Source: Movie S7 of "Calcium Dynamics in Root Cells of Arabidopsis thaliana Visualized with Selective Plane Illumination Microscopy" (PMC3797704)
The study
The authors build a light-sheet microscope (SPIM) with two simultaneous detection channels and use it to image a FRET-based calcium sensor in roots of living Arabidopsis seedlings, held upright with the root in solution, while chemical stimuli are added.

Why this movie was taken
It is part of the single-plane recordings of stimulated primary root tips. The 12–14 day-old seedling expresses the calcium sensor Cameleon YC3.6 in the cytosol (NES-YC3.6). ATP is added to a corner of the imaging chamber to a final 0.1 mM. One panel shows the cpVenus/CFP ratio in false colour; a higher ratio means higher calcium. No colour bar, clock, scale bar or mark of ATP addition is visible in the frames supplied. The paper says horizontal lines in SPIM images come from shadows within the light sheet. The movie plays at 4 times real time; the frame interval is not given for this movie (single planes were typically taken at 2–10 Hz).

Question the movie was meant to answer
Does cytosolic calcium in the root tip change when external ATP is added, and if so, where, when and for how long?

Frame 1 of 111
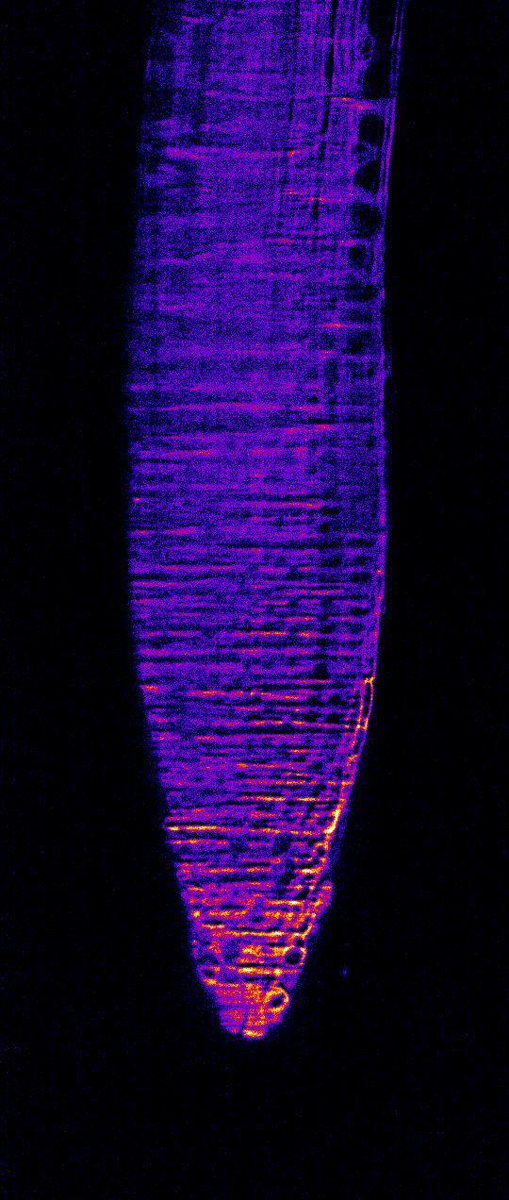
This is a living Arabidopsis primary root tip. The root cap covers the apex and flanks, the small, dividing cells of the meristem lie behind it, and further shootward the cells lengthen as their vacuoles expand. All of them express NES-YC3.6, in which calcium binding brings CFP and cpVenus closer and raises their ratio. The sensor is kept out of nuclei and vacuoles, so the dark, round gaps in the cap and outer cell files are probably these compartments, ringed by thin cytosol.

Resting plant cells hold cytosolic calcium near 100 nM, using pumps and exchangers to move it into the wall, vacuole and ER. Extracellular ATP, which damaged cells release, is known from other work to act through the receptor kinase DORN1 (P2K1) and open calcium entry. The experiment asks which cells respond to it, and how briefly.

The root now looks unstimulated: the ratio is low and fairly even through the meristem and elongating region, with no advancing front. It is higher in the cap and along one flank near the tip, which could be a higher resting level or uneven sensor signal and optics. The crosswise bands are light-sheet shadows, not calcium. With no mark of ATP addition, this is presumably the baseline.

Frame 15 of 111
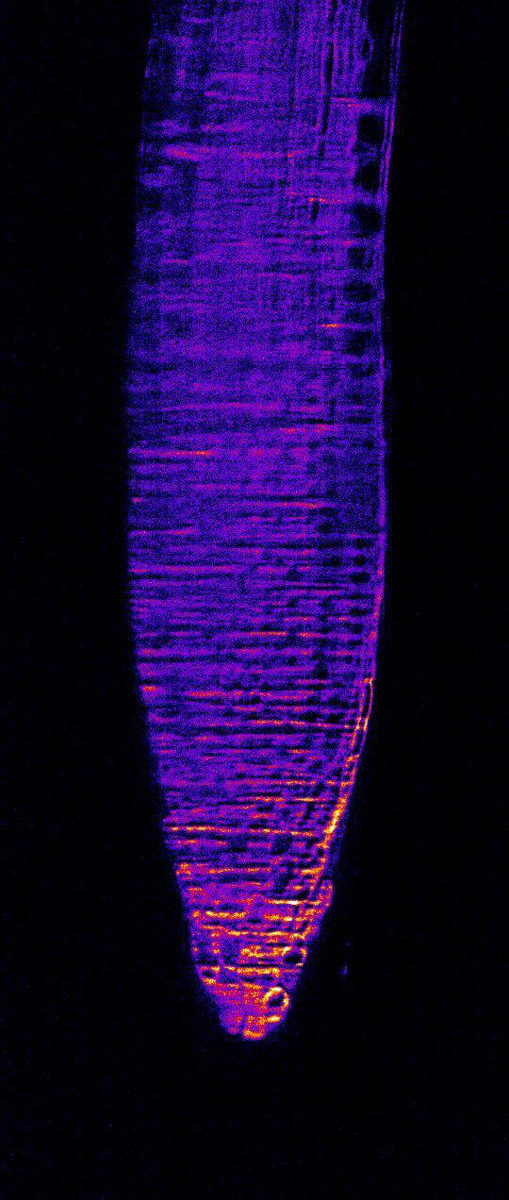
The root cells are still holding cytosolic calcium at a steady resting level, with entry and export presumably in balance. The NES-YC3.6 ratio shows no sustained rise in the meristem or elongating cells, and no front starts at the epidermis or the tip. Either ATP has not been added, or it has not yet diffused from the chamber corner to the root in sufficient amounts; the frames cannot separate these.

The cap and the nearby flank keep their higher ratio throughout, so this is a standing difference rather than a passing calcium transient, though uneven signal or optics could still cause it. In the outer file of the elongating region, the dark, probably vacuolar spaces change outline slightly while the ratio around them stays low. Small movements of cytosol and vacuole, or a slight shift of the optical plane, would explain this without a calcium response.

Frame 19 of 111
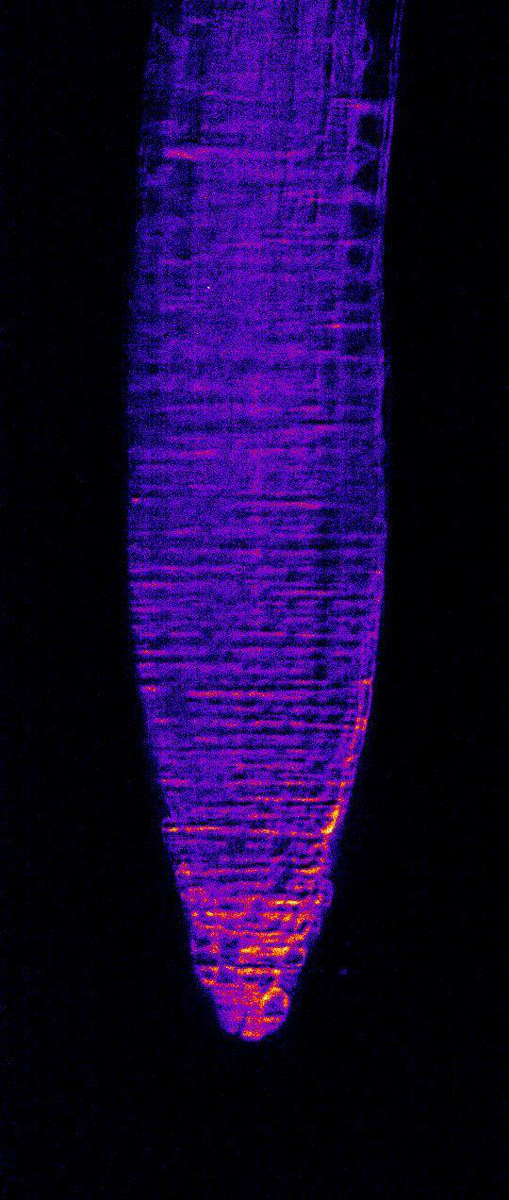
The root cells still show no calcium response. The NES-YC3.6 ratio stays low through the meristem and elongating region, and no front starts at the tip, epidermis or vascular core. What changes is probably which cells lie in the light sheet. Between the last two frames, the vacuolar gaps in the outer elongating file change shape, the ringed cell in the cap loses its sharp outline, and the shadow bands rearrange, all at once along the root. Independent cells would hardly remodel together so quickly, so the root has probably been nudged or bent slightly. Liquid moving as ATP is added could do this, but nothing here confirms it.

The high-ratio strip along the flank fades and shortens with the same shift, while the cap stays high. This weakens the earlier reading of the flank as a standing calcium difference, since its signal seems to depend partly on the plane. The drop there need not mean that calcium is being exported.

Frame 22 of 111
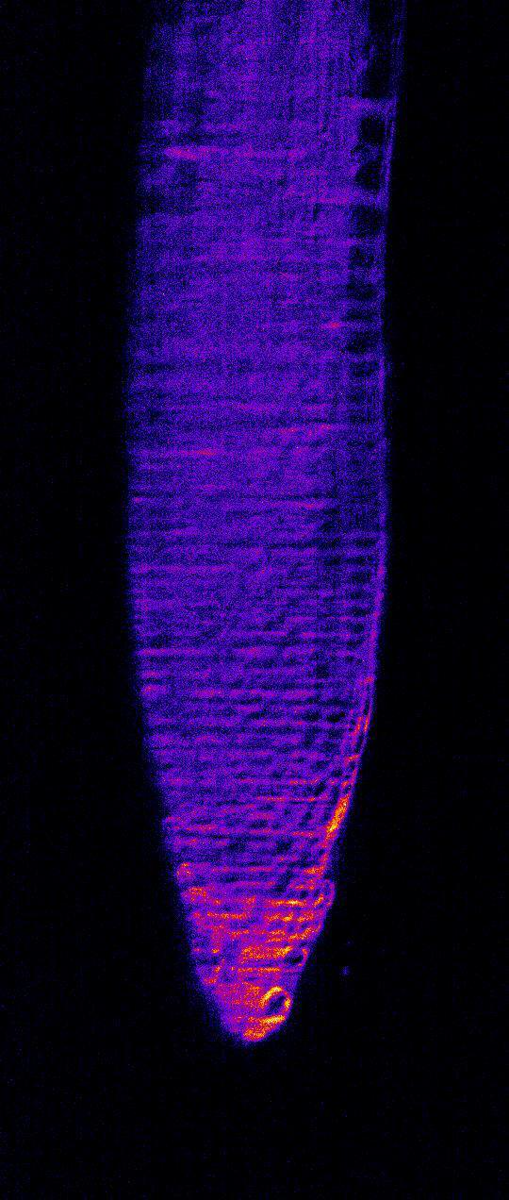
The root cells still hold cytosolic calcium at rest. The NES-YC3.6 ratio does not rise in the meristem or elongating region, and no front enters from the epidermis or cap. The striping across the meristem stays strong, then weakens everywhere within a single frame at the end of the interval. Calcium spreading from cell to cell would be expected to advance through the tissue, and export would not follow shadow lines, so the weakening is better explained by a change in how the light sheet crosses the root.

Cell outlines change at the same moment. The ringed cap cell, probably cytosol around a large vacuole, is clearly outlined again, and the vacuolar gaps in the outer elongating file change shape. The bright flank strip becomes a broader patch, so its earlier fading was not a lasting fall in calcium. This supports another small movement of the root, possibly from stirred solution, but does not show that ATP has reached it.

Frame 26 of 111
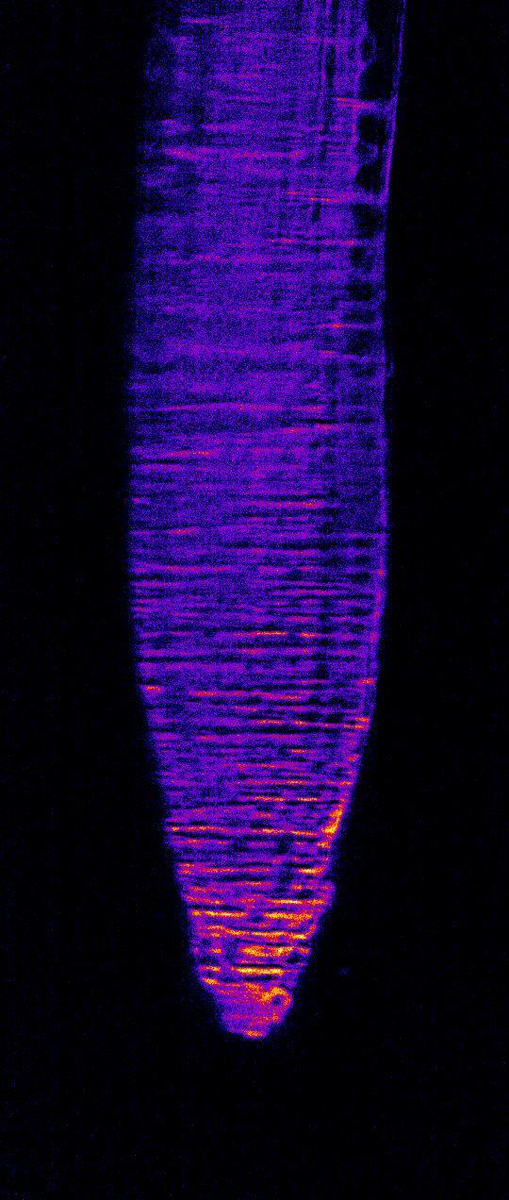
The root cells have probably not yet answered ATP. NES-YC3.6 reports a higher ratio only in thin crosswise lines through the meristem and cap, while the cytosol between them stays low, and much of the elongating region is unchanged. Calcium entering through the plasma membrane would be expected to raise the ratio throughout a cell's cytosol, probably first in outer cells that meet ATP. Here the lines cut across many cell files, strengthen, weaken and then sharpen again, which fits a shifting light sheet better than channels opening and pumps clearing calcium within a few frames. A small early rise beneath the stripes cannot be excluded.

The cells in the plane change too: the ringed cap cell loses its clear outline, and long walls between elongating files become visible, probably as the root moves slightly. The flank patch near the cap stays high without spreading shootward, so it is not launching a calcium wave. A real response should fill the low bands and persist.

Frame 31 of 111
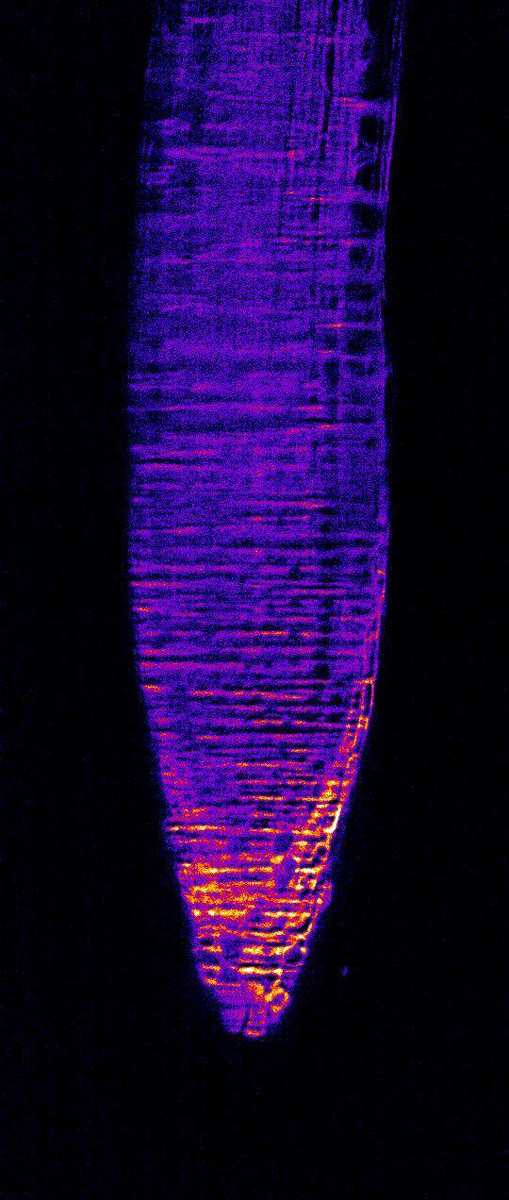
The root tip has probably begun to answer ATP. The NES-YC3.6 ratio climbs over successive frames in the cap and neighbouring cells, first along the flank that was already high and, within a frame or two, as a growing patch on the opposite side. That patch fills the low spaces between the shadow lines, the test set earlier for a real response, so calcium is now probably entering the cytosol faster than pumps remove it. The flank patch, which had not been spreading, now extends shootward through the outer cells, probably lateral root cap and perhaps epidermis. Their cytosol appears as high-ratio rims around dark vacuoles or nuclei. Sharper outlines there suggest a small focus shift too, but this would not easily explain a steady rise on both sides.

The outermost apex does the opposite and dims, probably because the plane has shifted within these last cap cells, so its calcium cannot be judged here. Most of the meristem and the elongating region stay low. ATP may reach the tip's flanks first, or these cells may be more sensitive. Entry through channels downstream of DORN1 is plausible, but internal release is not excluded.

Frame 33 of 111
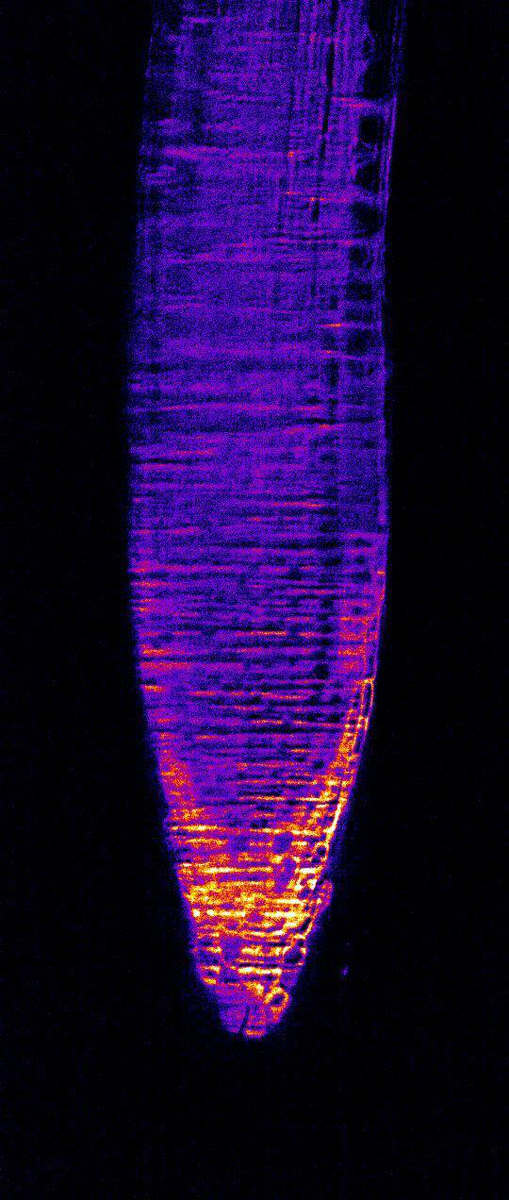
The root tip's calcium response is strengthening and spreading through the outer tissues. The NES-YC3.6 ratio rises in each frame, filling the middle of the cap so that the two flank patches join, and climbing shootward along both sides. Cell outlines and shadow lines barely move, so the rise is now hard to blame on focus, which supports the earlier reading of a real response.

The high ratio forms a cup around the meristem, whose inner cells stay low between the stripes. Outer cells, probably lateral root cap and epidermis, would meet ATP first, while inner cells may be shielded or less sensitive. On one flank, cells further shootward brighten as a patch beyond the strongest signal. This fits ATP reaching many surface cells almost together, although a fast cell-to-cell relay remains possible.

Calcium entry still seems to outpace export, as no responding region is falling. The extreme apex and the elongating region have not clearly joined in.

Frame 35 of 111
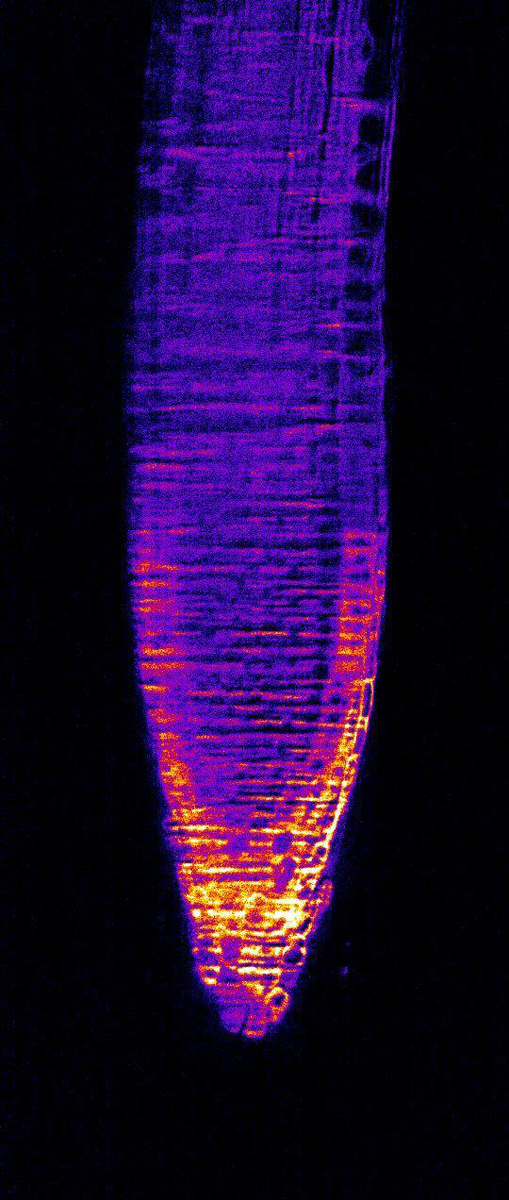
Calcium is now rising strongly in the outer cells flanking the meristem, on both sides of the root. The NES-YC3.6 ratio climbs in each frame between and along the shadow lines, while the cap brightens more slowly, perhaps nearing its peak or the top of the display range. The patch seen earlier on one flank intensifies within nearly fixed edges, and a matching zone develops opposite. Calcium is therefore probably increasing within many cells at once, as expected if ATP reaches them from the solution, although a relay faster than the frame interval could look similar.

The response stops sharply at an inner cell file, leaving the meristem core little changed. The responding layer is probably epidermis, perhaps with lateral root cap; its inner neighbours may be shielded from ATP or less sensitive. The abrupt shootward limit may mark a cell boundary, though a shadow could sharpen it. Elongating cells remain near rest, the extreme apex stays low, and no responding region is recovering yet.

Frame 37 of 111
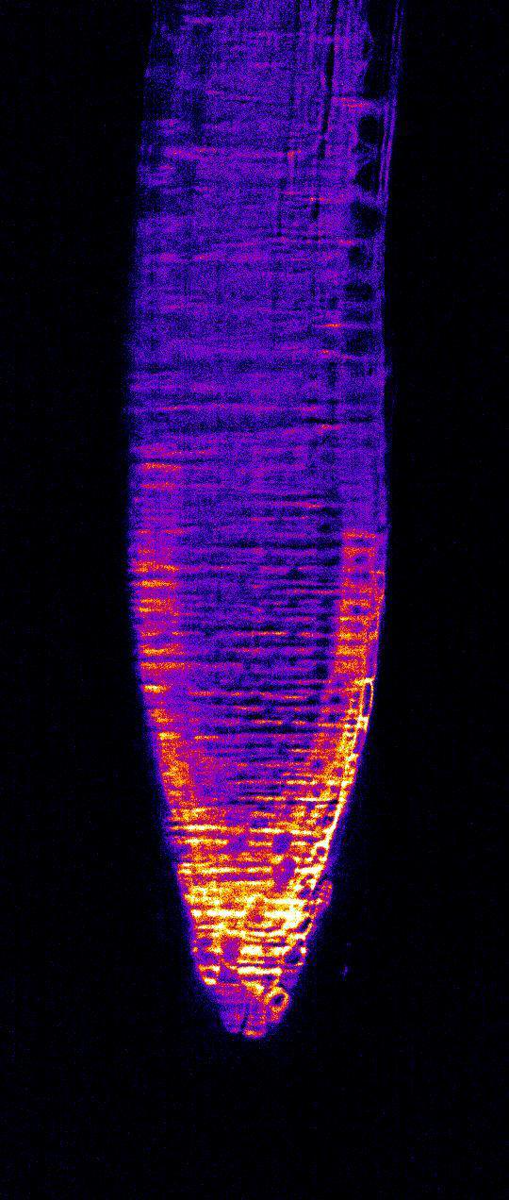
The calcium response is recruiting outer cells further shootward, but unequally on the two sides. On one flank, cells beyond the earlier limit raise their NES-YC3.6 ratio over successive frames, starting along the shadow lines and then filling the spaces between them. On the opposite flank, the ratio keeps rising within the responding block and a sharp step remains at its shootward edge. The outer cells just beyond that step also begin to rise, but to only about half the increase just inside it, and less further away. The edge therefore marks cells that respond later or more weakly rather than a barrier to the response. Uneven arrival of ATP, different sensitivity among neighbouring cells or a signal weakening as it is relayed could each explain this, and a shadow may sharpen the step.

The newly responding strip still ends at an inner cell file, so the response follows the outer tissue, probably epidermis, rather than crossing the root. The cap remains high and still climbs, though more slowly than before. Most of the meristem core and the elongating region stay low, and no responding region is recovering.

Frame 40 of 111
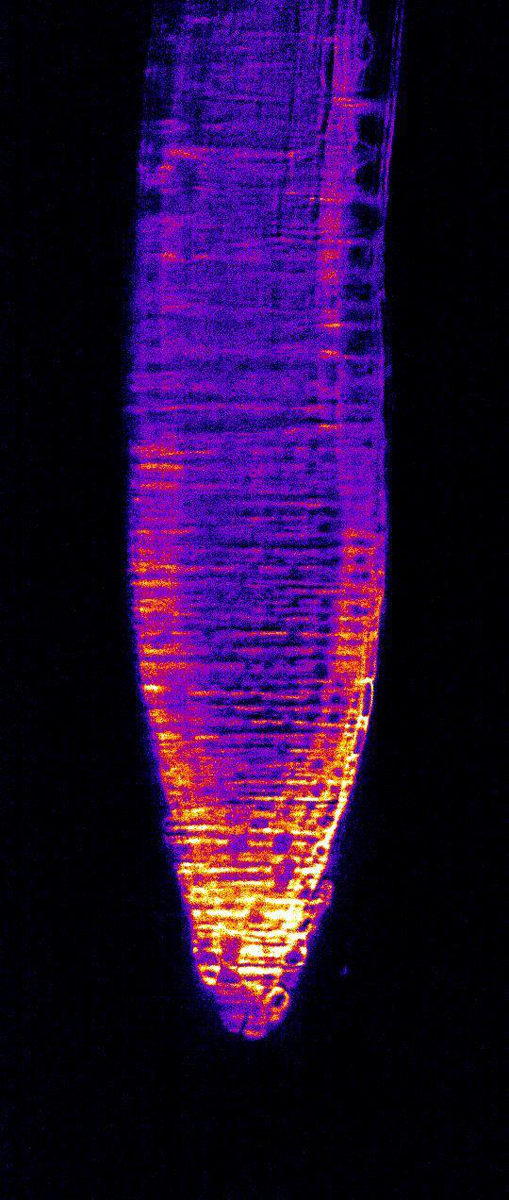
Elongating cells are now joining the calcium response, well shootward of the active tip. Over successive frames, the NES-YC3.6 ratio rises along one file just inside the vacuole-filled outer cells, with a fainter, matching rise on the opposite flank. Cell outlines stay nearly fixed and the rise fills spaces between shadow lines, so a focus shift is unlikely to explain it.

The two flanks differ in how the rise is arranged. On one, much of the file rises almost together, while the outer cells between it and the tip's responding block rise too, but less. That fits ATP acting locally along the root. On the other flank, the outer cells have been responding in sequence away from the tip, those nearer the meristem before those in the elongating region. ATP arriving first at the tip would do this, but so would a relay passing shootward. The file is probably cortex, which would qualify my earlier view that the response is confined to the outermost tissue. The vacuole-filled outer cells may also respond, but their thin cytosol makes that hard to judge.

The cap still climbs slightly, whereas the flank blocks beside the meristem have largely stopped rising, perhaps as export begins to match entry. The central tissue stays low.

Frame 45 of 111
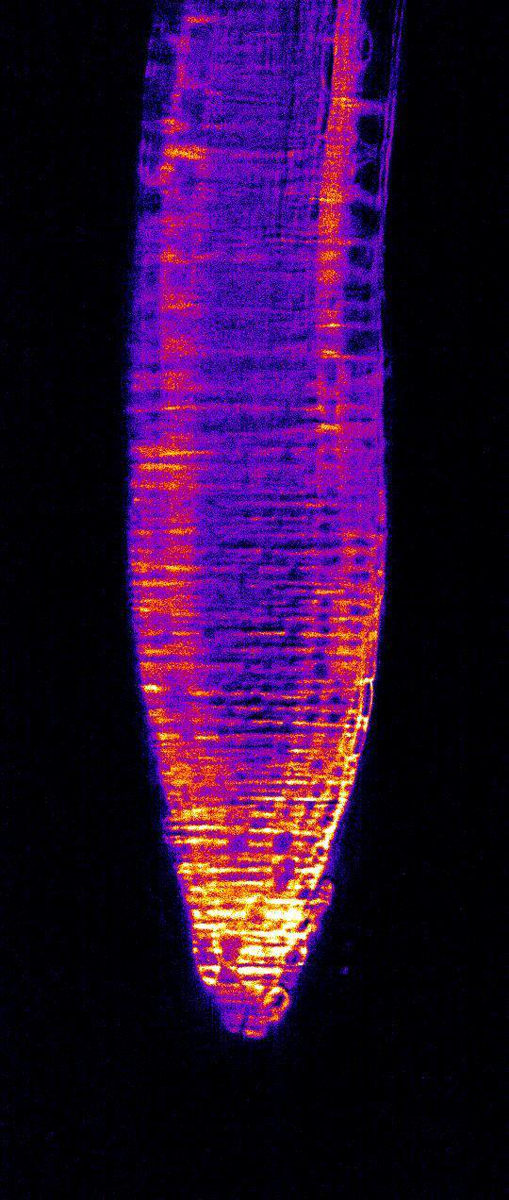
The calcium response is now moving inward, while the first cells to respond reach a plateau. In the elongating region, the NES-YC3.6 ratio keeps climbing in the inner files on both flanks, probably cortex, then levels off near the end on one flank as entry and export approach balance. On that flank the whole visible length rises almost together; on the other, the most shootward part lags by about three frames, so a short delay away from the tip remains on one side.

Beside the meristem, the outer blocks, probably epidermis, hold their high ratio with little change while files just inside them strengthen on both flanks. The earliest responders, the cells flanking the cap, slip slightly. Because outlines and shadow lines stay nearly fixed, this probably means that pumps and exchangers have caught up with entry in the outer tissue and are just overtaking it near the cap. The inward delay could come from ATP diffusing through the walls or from a signal relayed by outer cells; these frames cannot distinguish them.

The sharp inner boundary seen earlier was therefore partly a delay, not a fixed limit. The middle of the cap stays high and the central tissue low.

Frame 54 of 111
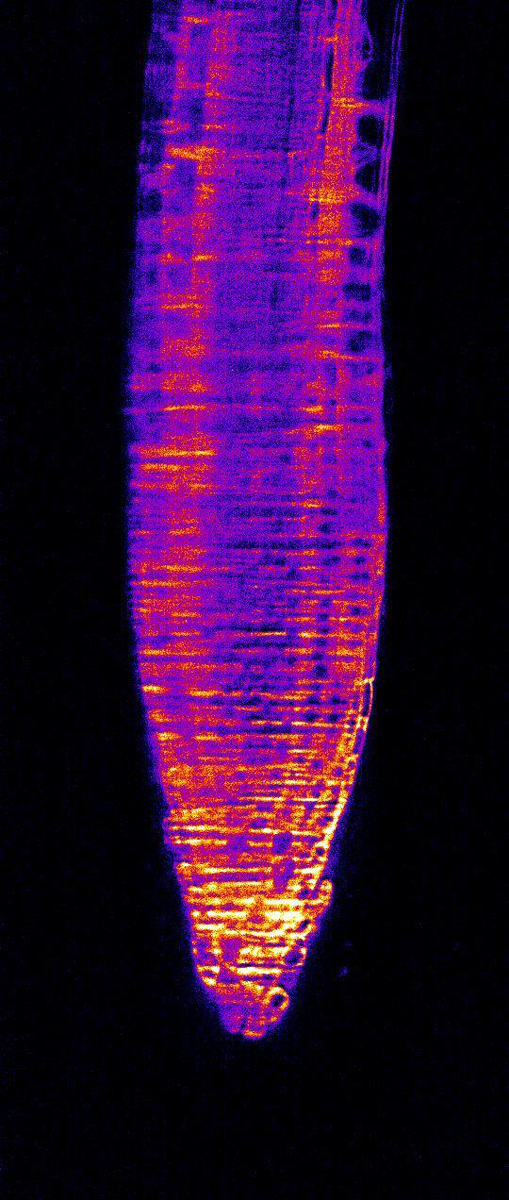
The calcium response is moving inward one cell file at a time. In the elongating region on one flank, a second file just inside the first, probably endodermis or inner cortex, raises its NES-YC3.6 ratio gradually until it equals or exceeds its outer neighbour, which levels off and fades in places. The opposite flank also broadens inward, less distinctly. The new file rises along much of its visible length at once, so the delay runs mainly across the root rather than along it. ATP diffusing through the walls would do this, but so could a signal passed between files. One exception is that the thin cytosol of the vacuole-filled outer cells on the opposite flank is still rising, later than the cortical file inside it.

In the meristem, the raised ratio reaches deeper cells, while the outer blocks on both flanks begin a clear decline. The cap weakens with them, losing about a fifth of its rise, so export now probably exceeds entry in the tissues that responded first. The central tissue, presumably the stele, rises only faintly; light scattered from its brighter neighbours could contribute, so its own response remains uncertain.

